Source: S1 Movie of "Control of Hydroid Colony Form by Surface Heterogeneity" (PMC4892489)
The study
The authors grow colonies of the hydroid Podocoryna carnea (one clonal strain, P3) on silicon wafers etched with grooves of different sizes and layouts, and image how the colonies develop. A colony consists of stolons, tubes that elongate and branch over the surface inside a chitinous covering (perisarc), and polyps, which form on top of the stolons. Colonies are started from small explants tied on with thread, which is removed after 2-7 days, and are fed brine shrimp larvae every other day.

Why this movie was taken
It is a representative colony from a pilot experiment using square grids of different spacing. Here the channels are 50 μm wide and 50 μm deep and cross at 90° every 700 μm. Single greyscale top view of a living colony; no fluorescent marker or stain is described for it. Images were taken about weekly; the printed labels run from Day 7 to Day 91 (12 frames). There is no scale bar; the grid spacing gives the scale. The bright vertical band at the left on Day 7 is not identified in the paper.

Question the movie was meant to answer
How is the growing colony arranged relative to the etched grid over about three months?

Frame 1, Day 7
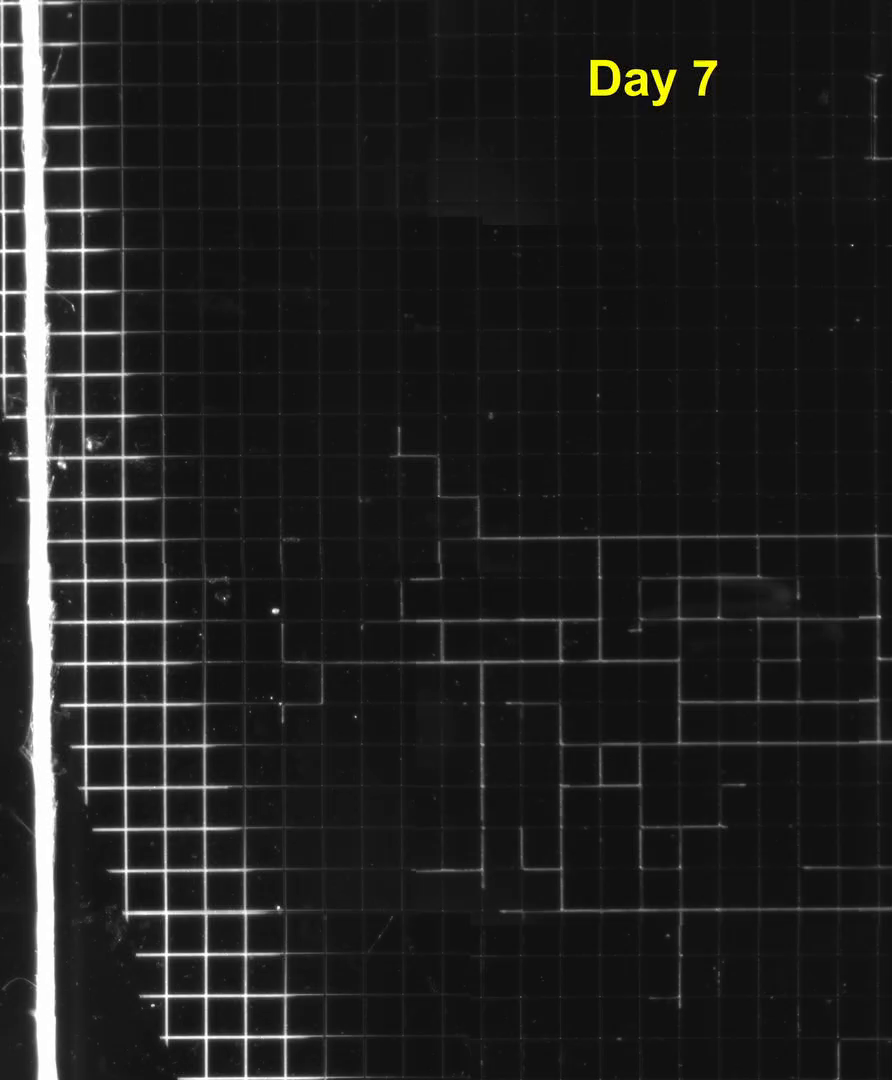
A *Podocoryna* colony is one continuous animal. Its stolons are tubes of two epithelial layers, ectoderm and endoderm, inside a chitinous perisarc, and they carry gastrovascular fluid between feeding polyps. Known from other work, stolons lengthen at their tips, bud lateral branches, and can fuse on meeting another stolon, while contractions of polyps help drive the food-laden fluid that supplies growth. On flat surfaces, stolon direction and branching angle are not set by a lattice; here the experiment asks whether 50 μm grooves can dictate them, and whether that hold lasts as the colony thickens and adds polyps.

At Day 7 the colony is a sparse, young network, and its stolons already follow the channels. They run straight, some for ten or so grid spacings (about 7 mm), and turn or branch at right angles at crossings, in places stepping like a staircase. Several end blindly, probably at growing tips, while closed rectangles suggest that some stolons have fused. Most channels are still unoccupied. The network continues past the edge away from the bright band, so the explant probably lies on that side. A blurred shape over the stolons may be a polyp. The evenly lit grid beside the band is probably light scattered by channel walls, not tissue.

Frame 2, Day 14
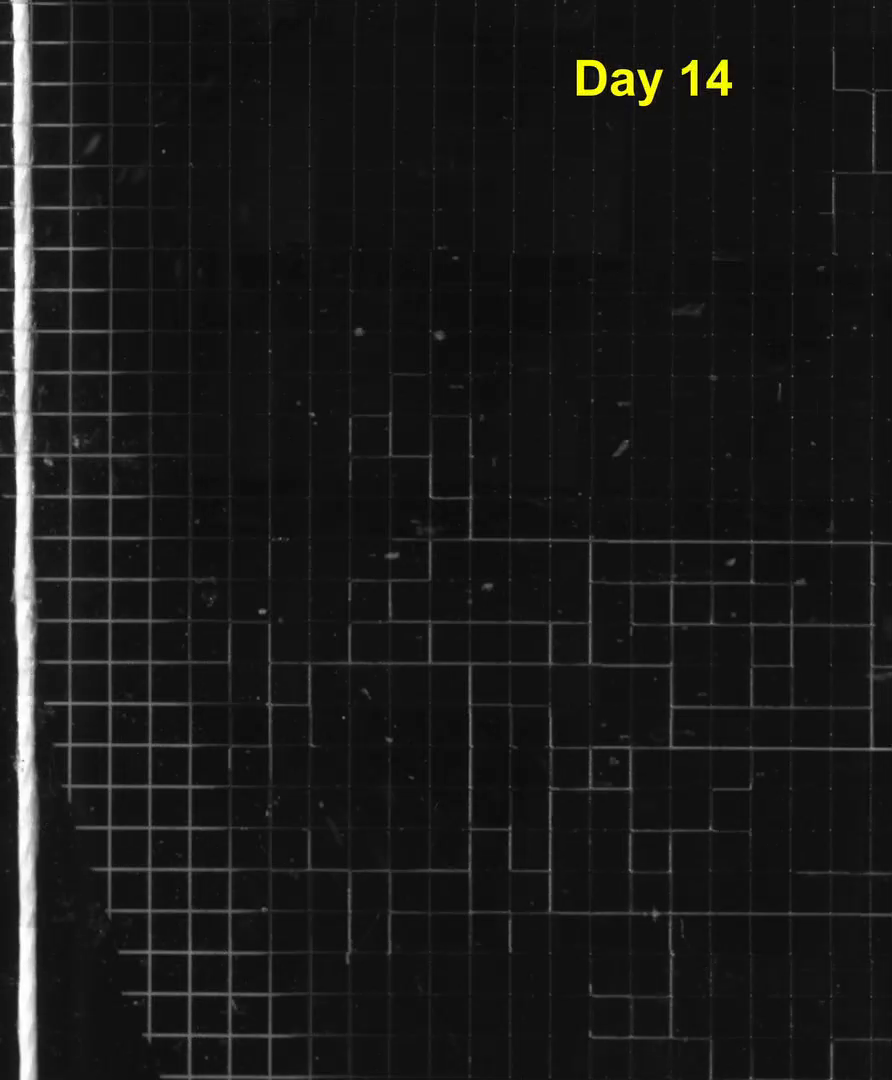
The colony is growing outward and cross-linking at once, and both new tips and new connections stay in the grooves. Two leading stolons on the side toward the bright band have each advanced about two and a half grid spacings (nearly 2 mm) along their channels, then put out side branches at right angles. A separate arm in the far upper corner has also lengthened by turning at crossings.

Behind these tips, the network is closing. The Day 7 staircase now bears rectangular loops, and several blind branches have reached neighbouring stolons. The unbroken junctions suggest tip-to-stolon fusion, though the movie cannot show that the lumens joined; known anastomoses in hydroids give gastrovascular fluid alternative routes.

Older stolons keep their positions, so growth has added to the existing network rather than remodelled it. The grooves probably guide tips by contact and confinement, with crossings offering a limited choice of directions. The blurred shape is gone, leaving its identity as a polyp unsupported.

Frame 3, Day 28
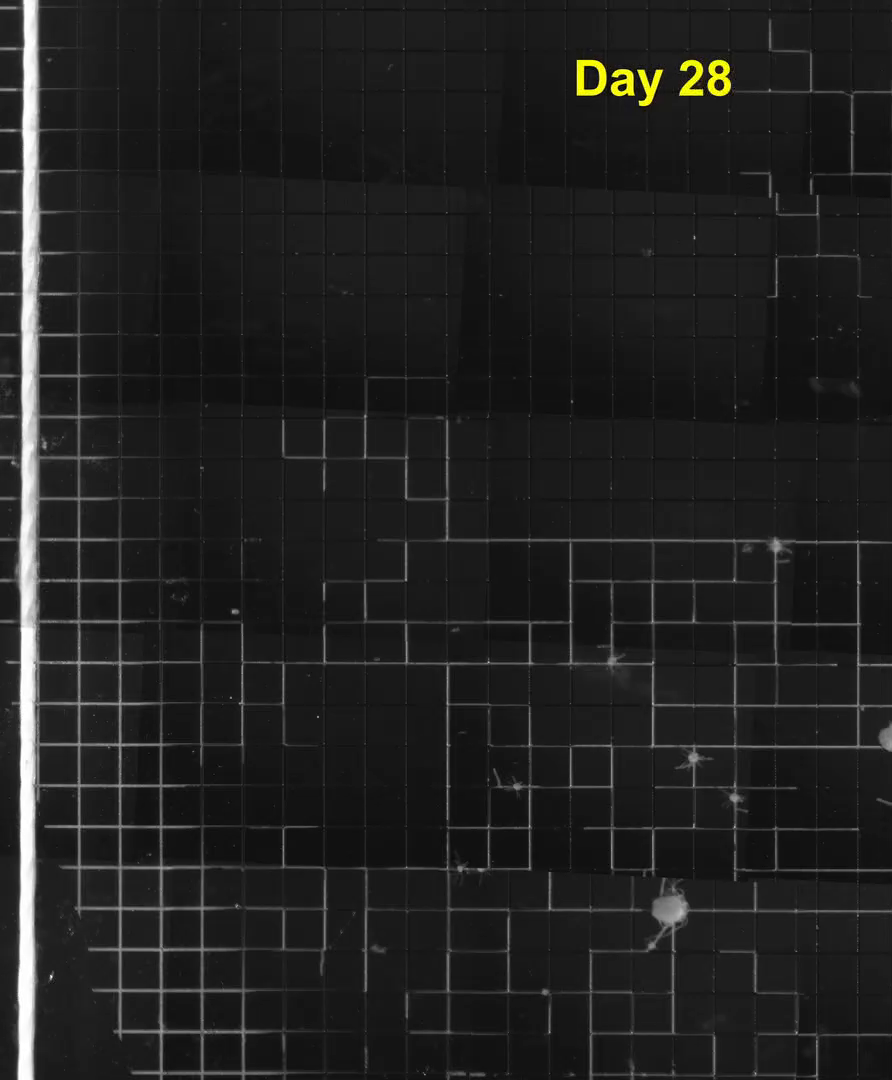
In the two weeks since Day 14 the colony has added its feeding organs: several star-shaped polyps now stand on the established network, their tentacles radiating, where none could be identified before. They lie over or close to occupied channels, several near crossings, and well behind the outer tips. In this species polyps are known to bud atop existing stolons (PMC4659590), so the grooves probably influence where they form indirectly, by placing the stolons. One polyp is far larger, about 0.6 mm across; it may be distended with food, though a reproductive polyp cannot be excluded.

The polyps also bring the first breaks in the grid rule. Short oblique tubes beside a few of them cross the plateau, and the largest sends one about 0.7 mm to a small head.

Stolons keep extending in the channels, but modestly for a two-week interval. The arm at the far upper corner gains about two or three grid spacings and new right-angle branches, while the leading arm toward the bright band adds only about one. Elsewhere, the lower network gains more rectangular loops, perhaps fed by the new polyps. Offsets at mosaic seams should not be read as broken stolons.

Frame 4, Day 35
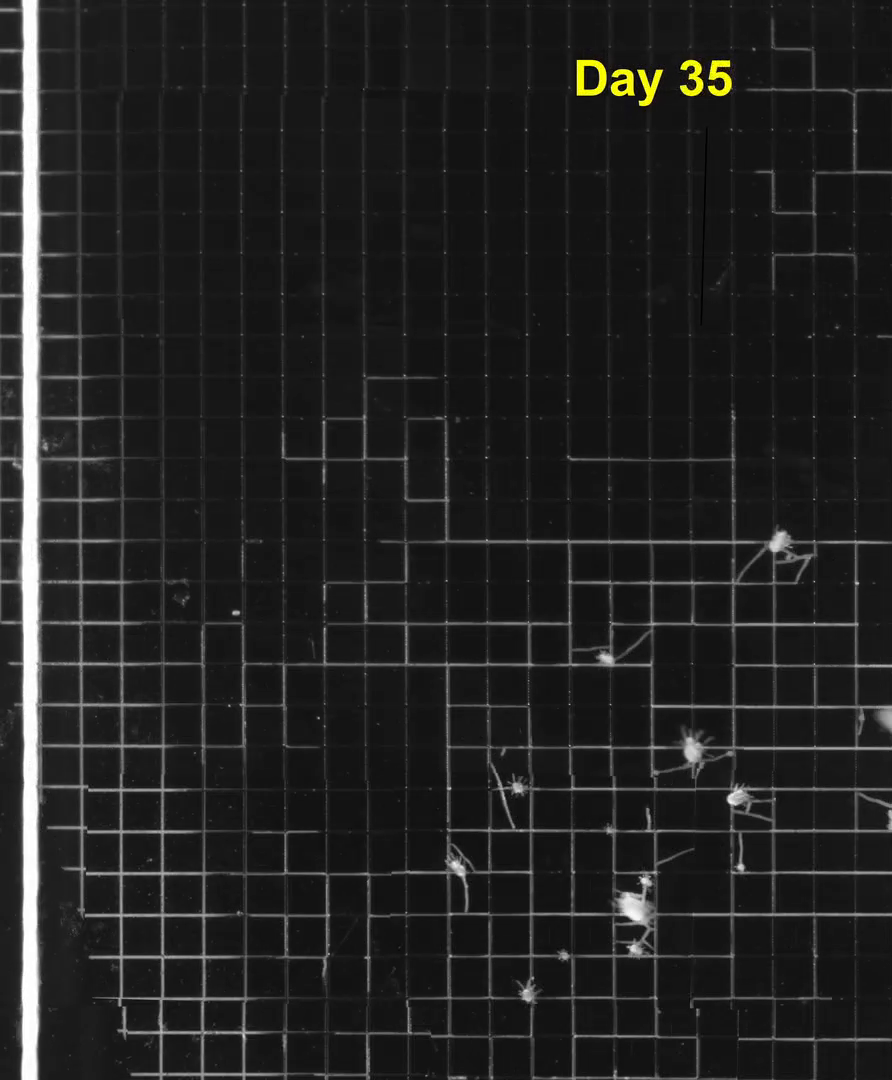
The colony is now breaking the grid rule more widely: beside its polyps, tubes run obliquely over the plateaus between channels, some for more than 1 mm. They are probably surface stolons budded near polyp bases, although some short ones ending in small heads could be polyp stalks seen side-on. Several reach a channel and cannot be followed beyond it, so tips may drop in or fuse with a stolon there.

The established polyps have grown, with thicker bodies and fuller tentacle crowns, and several small new ones have appeared. Better feeding probably favours local sprouting, and a tip starting on the plateau has no walls to steer it.

Elsewhere channels still guide growth, and fast. From the upper network edge one new stolon climbs about three grid spacings in a channel and carries a right-angle branch about four spacings long, nearly 5 mm of tube in a week. The leading arm toward the bright band and the far upper arm barely advance. The colony is therefore investing unevenly, in the polyp-bearing interior and in one active front, while other tips pause. Such selective growth is known in this species, where a few active tips can gain several millimetres after a meal while others nearby do not grow (PMC4567339).

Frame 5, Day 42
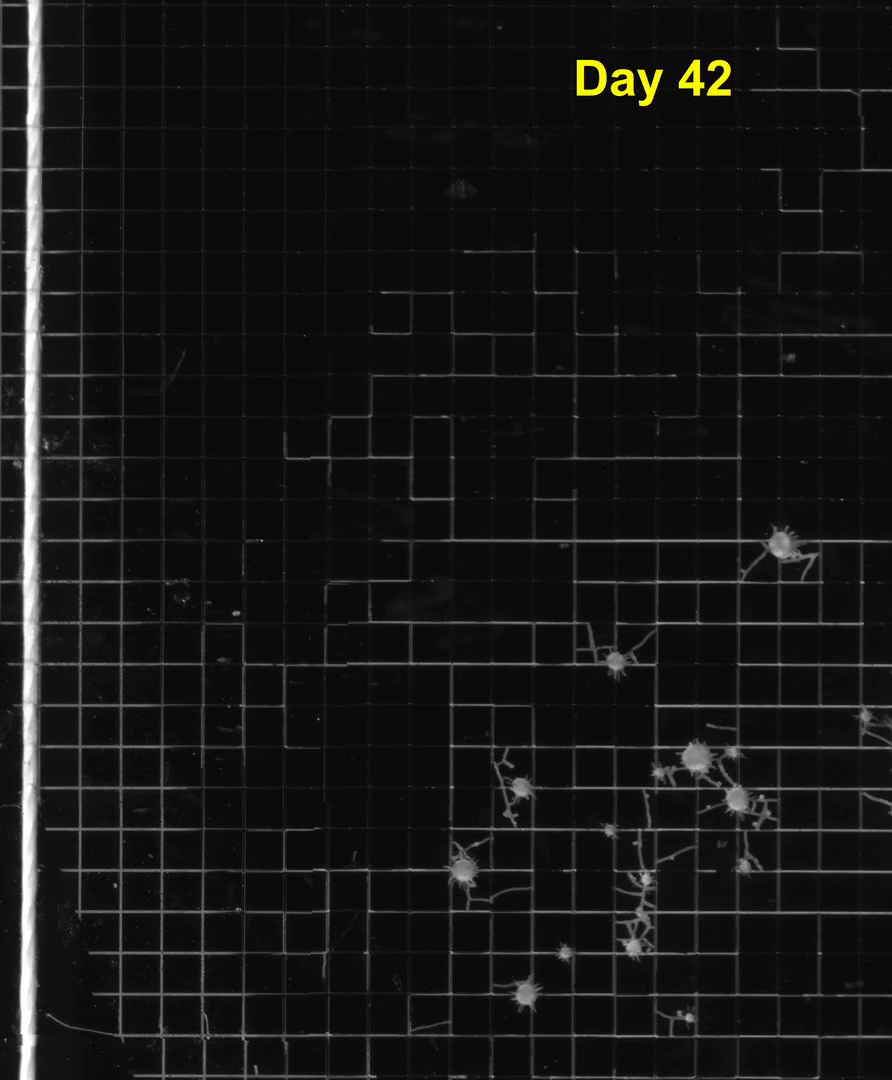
The colony is expanding on two outer fronts. Along its upper edge, stolons advance as much as five grid spacings (about 3.5 mm) in a week, still turning at crossings and closing rectangles; this front now lies about one spacing from the far upper arm. At the lower margin toward the bright band, a stolon fills about five spacings of one channel, reaches the edge of the grid and runs on as a curved tube for about 1.3 mm. Lit channels stop at this edge, so the ground beyond is probably ungrooved; the same stolon thus ran straight in a groove and bent once the groove ended. Higher on that side the front hardly moves.

On the plateaus beside polyps, the oblique tubes have branched and fused or crossed into small irregular networks. Several of their small heads have become tentacled polyps, supporting surface stolons that carry polyp buds. Most off-grid growth remains near polyps, but a few short oblique tubes in the lower network have none nearby, so some tips probably climb out of grooves.

Several established polyps have broader, rounder bodies, from growth, recent feeding or a more end-on view. The largest body is gone, leaving smaller polyps and tubes. It may have regressed, contracted or detached; weekly frames cannot tell which.

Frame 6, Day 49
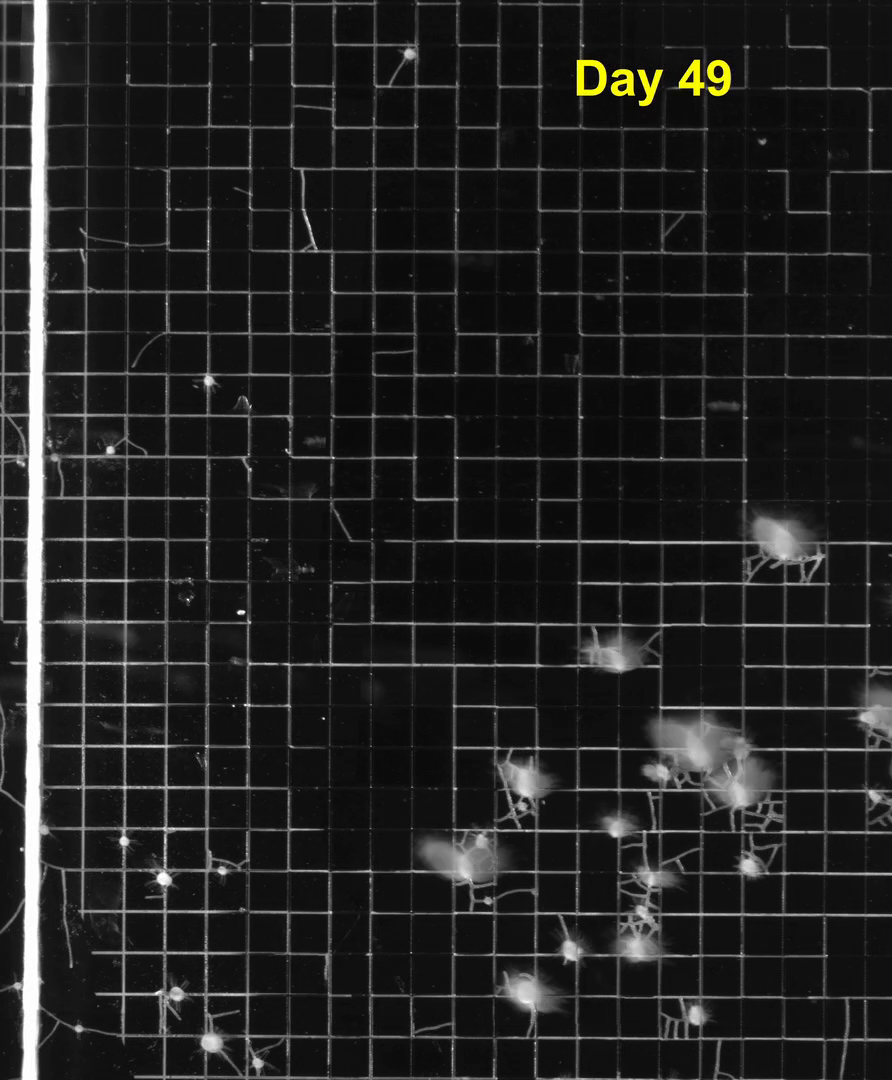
The colony has now spread across most of the formerly empty grid. Stolons have advanced roughly four to six spacings (3-4 mm) in places, both upward to the edge of view and toward the bright band, and have linked the upper front with the far upper arm through many rectangular loops. Most of this growth still follows channels and turns at crossings, so groove guidance survives the fastest expansion yet. New tentacled polyps on the band side give this once slow-moving region its own feeding sites, so some of the lit channels there must now hold stolons. Beyond the grid edge on that side, the curved tube has branched and carries a polyp.

Around older polyps, plateau tubes are denser and more cross-linked, probably through repeated branching and fusion. More oblique or curved tubes now cross single plateaus far from any visible polyp, which strengthens the case that some tips climb out of grooves.

Older polyps look blurred and enlarged, probably because they are extended above focus or moving, so their growth cannot be judged.

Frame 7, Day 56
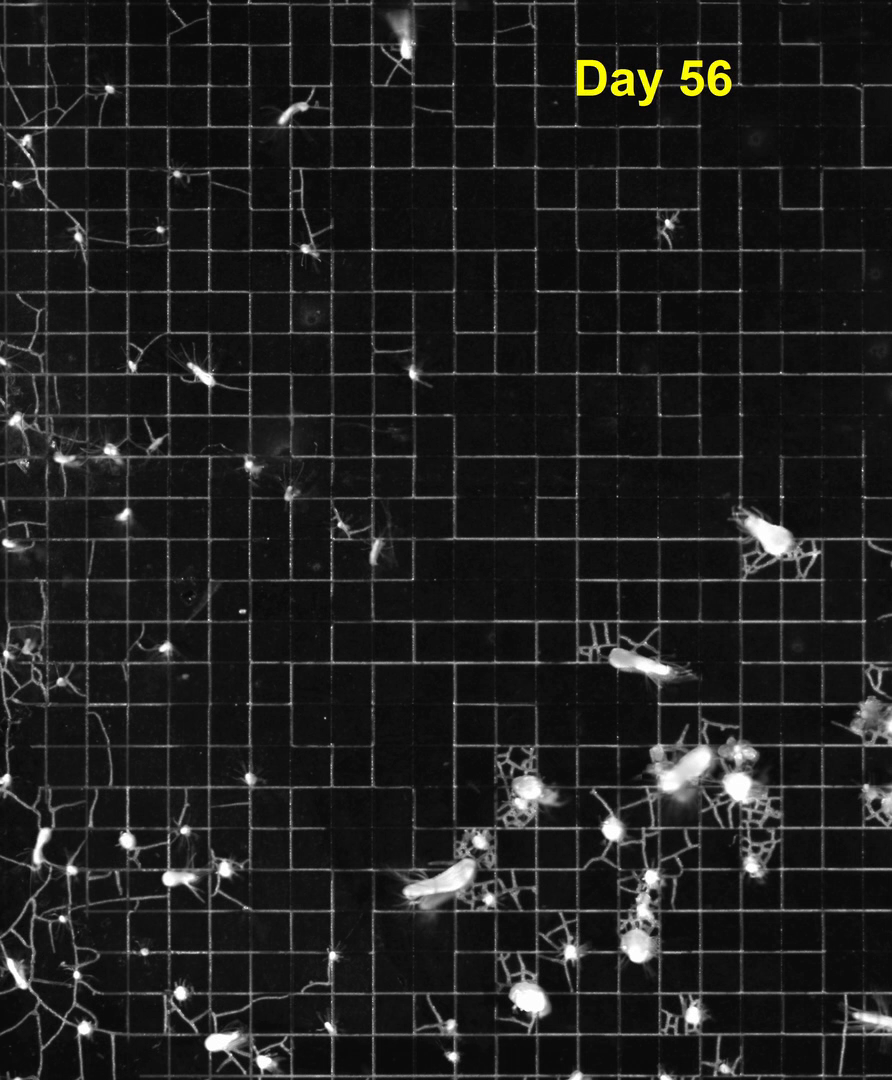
The colony is now turning its newly occupied ground into feeding territory. Small tentacled polyps have appeared across the region its stolons invaded by Day 49, while the channel network there has changed little. The stolons probably came first, with polyps following once they were supplied with fluid.

Several isolated oblique tubes that were bare at Day 49 now carry or adjoin a polyp. Plateau sprouting and polyp formation therefore often share a site, with the sprout appearing first in these cases. Some curved tubes still lack a visible polyp, so climbing tips remain possible.

Around older polyps, plateau tubes form tighter meshes that often stop at channels, where tips probably enter or fuse. These polyps, now in focus, have bodies up to about 1.3 mm long. Nearby clusters of rounded lobes could be polyp buds or reproductive polyps.

The bright band has gone, exposing many curved, branching stolons and polyps. On the lower part of that margin they lie beyond the slanting edge where lit channels ended earlier, so the ground is probably ungrooved and the disorder there is what stolons do without walls, not failed guidance. Some of the curved tubes continue onto the grid itself.

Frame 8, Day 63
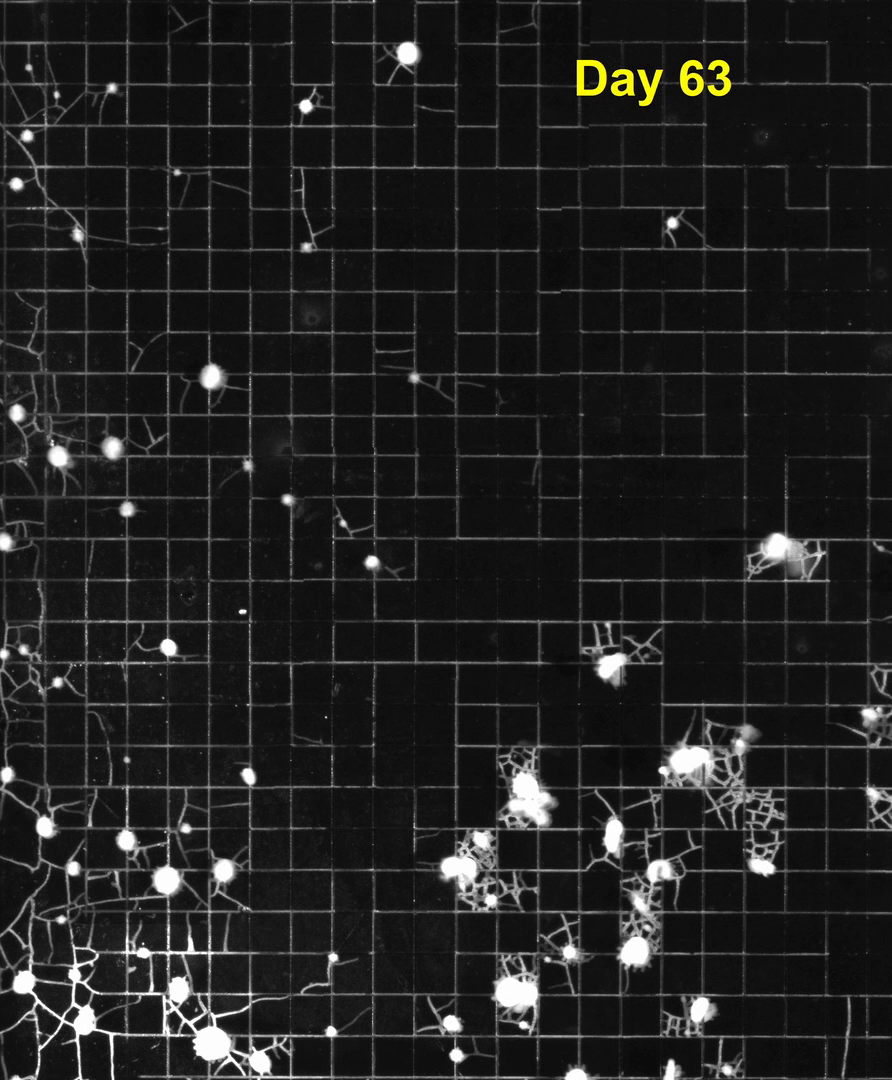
The colony's polyps have nearly all shortened and rounded up, while its stolon network has changed little. Bodies up to 1.3 mm long at Day 56 are now compact, roughly 0.5 mm, and most tentacles are withdrawn or hidden. So widespread a change suggests a shared trigger, either mechanical disturbance contracting the muscle or recent feeding distending the gut; an end-on view may add to it. Polyp size here is therefore a poor measure of growth.

Some polyps have been lost. One of the established polyps in the older region, about 0.5 mm across and tentacled at Day 56, is gone, leaving its mesh bare. On the upper band side two small tentacled polyps have gone or shrunk to a trace on tubes that remain. They may have regressed, detached or contracted beyond recognition. Two clusters of rounded lobes have also shrunk or gone; release of medusae from reproductive polyps could do this, but no medusa is visible. A nearby group has instead become larger and more lobed.

Channels still hold the stolons, with only a few added segments and short plateau sprouts, some merely uncovered by contraction. The much brighter corner stolons may carry food-rich fluid, but their background is brighter too, which favours exposure of that mosaic tile.

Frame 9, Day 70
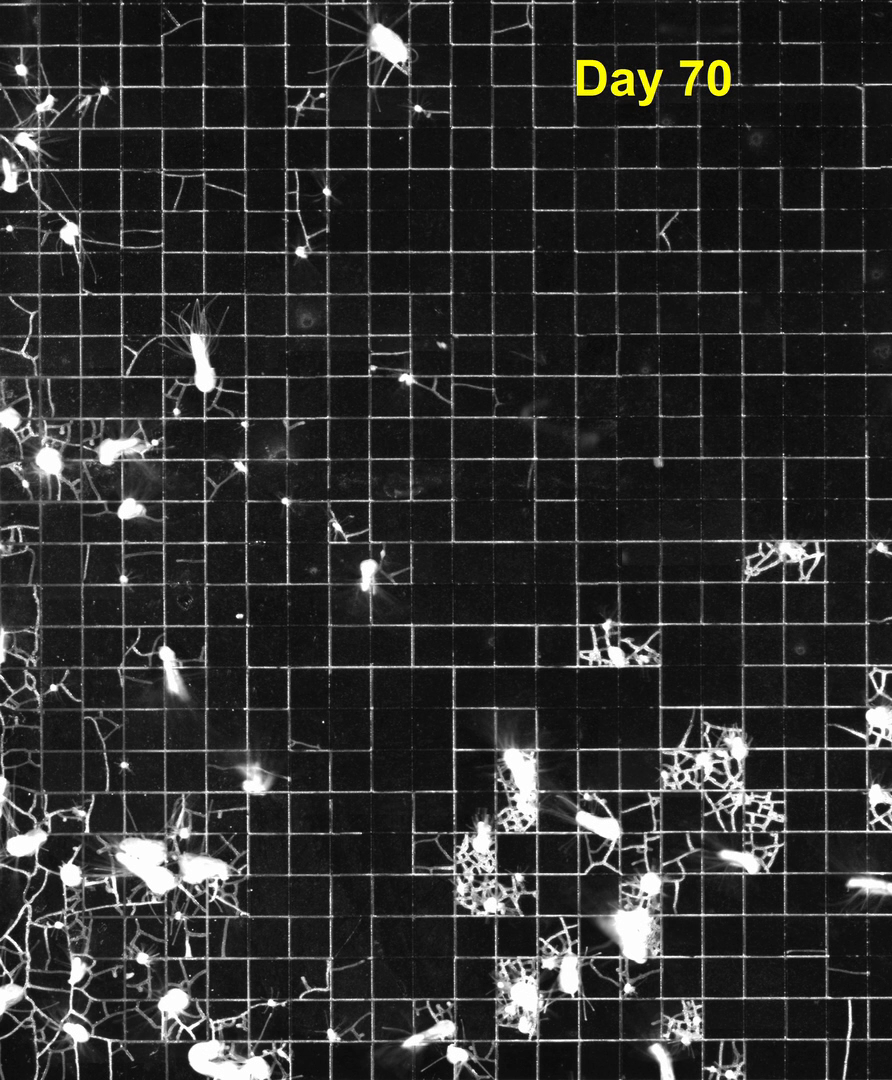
The colony has re-extended many of its polyps while losing others. Columns up to roughly 1 mm long again spread full tentacle crowns, so much of the Day 63 rounding was reversible, from contraction or gut filling, not lasting shrinkage. Several large bodies on the older meshes are gone or much smaller, however, and in the upper region two small polyps, one on the band side and one on the sparse ground, have left only their forked tubes. These polyps may have regressed and been resorbed, or detached; reproductive polyps could be among them, but none can be confirmed. On one older mesh, a small body at the opposite edge from the lost polyp is already in place. Tiny new polyps elsewhere, mostly toward the band side, suggest turnover.

The uncovered plateau meshes remain intact, so stolons outlast the polyps above them. Their outlines still end sharply at channels, supporting capture or fusion there. Channel stolons keep their courses, and a few short plateau tubes appear at the lower edge of the older region.

The corner stolons now match their neighbours, favouring exposure over food-rich fluid for their Day 63 brightness.

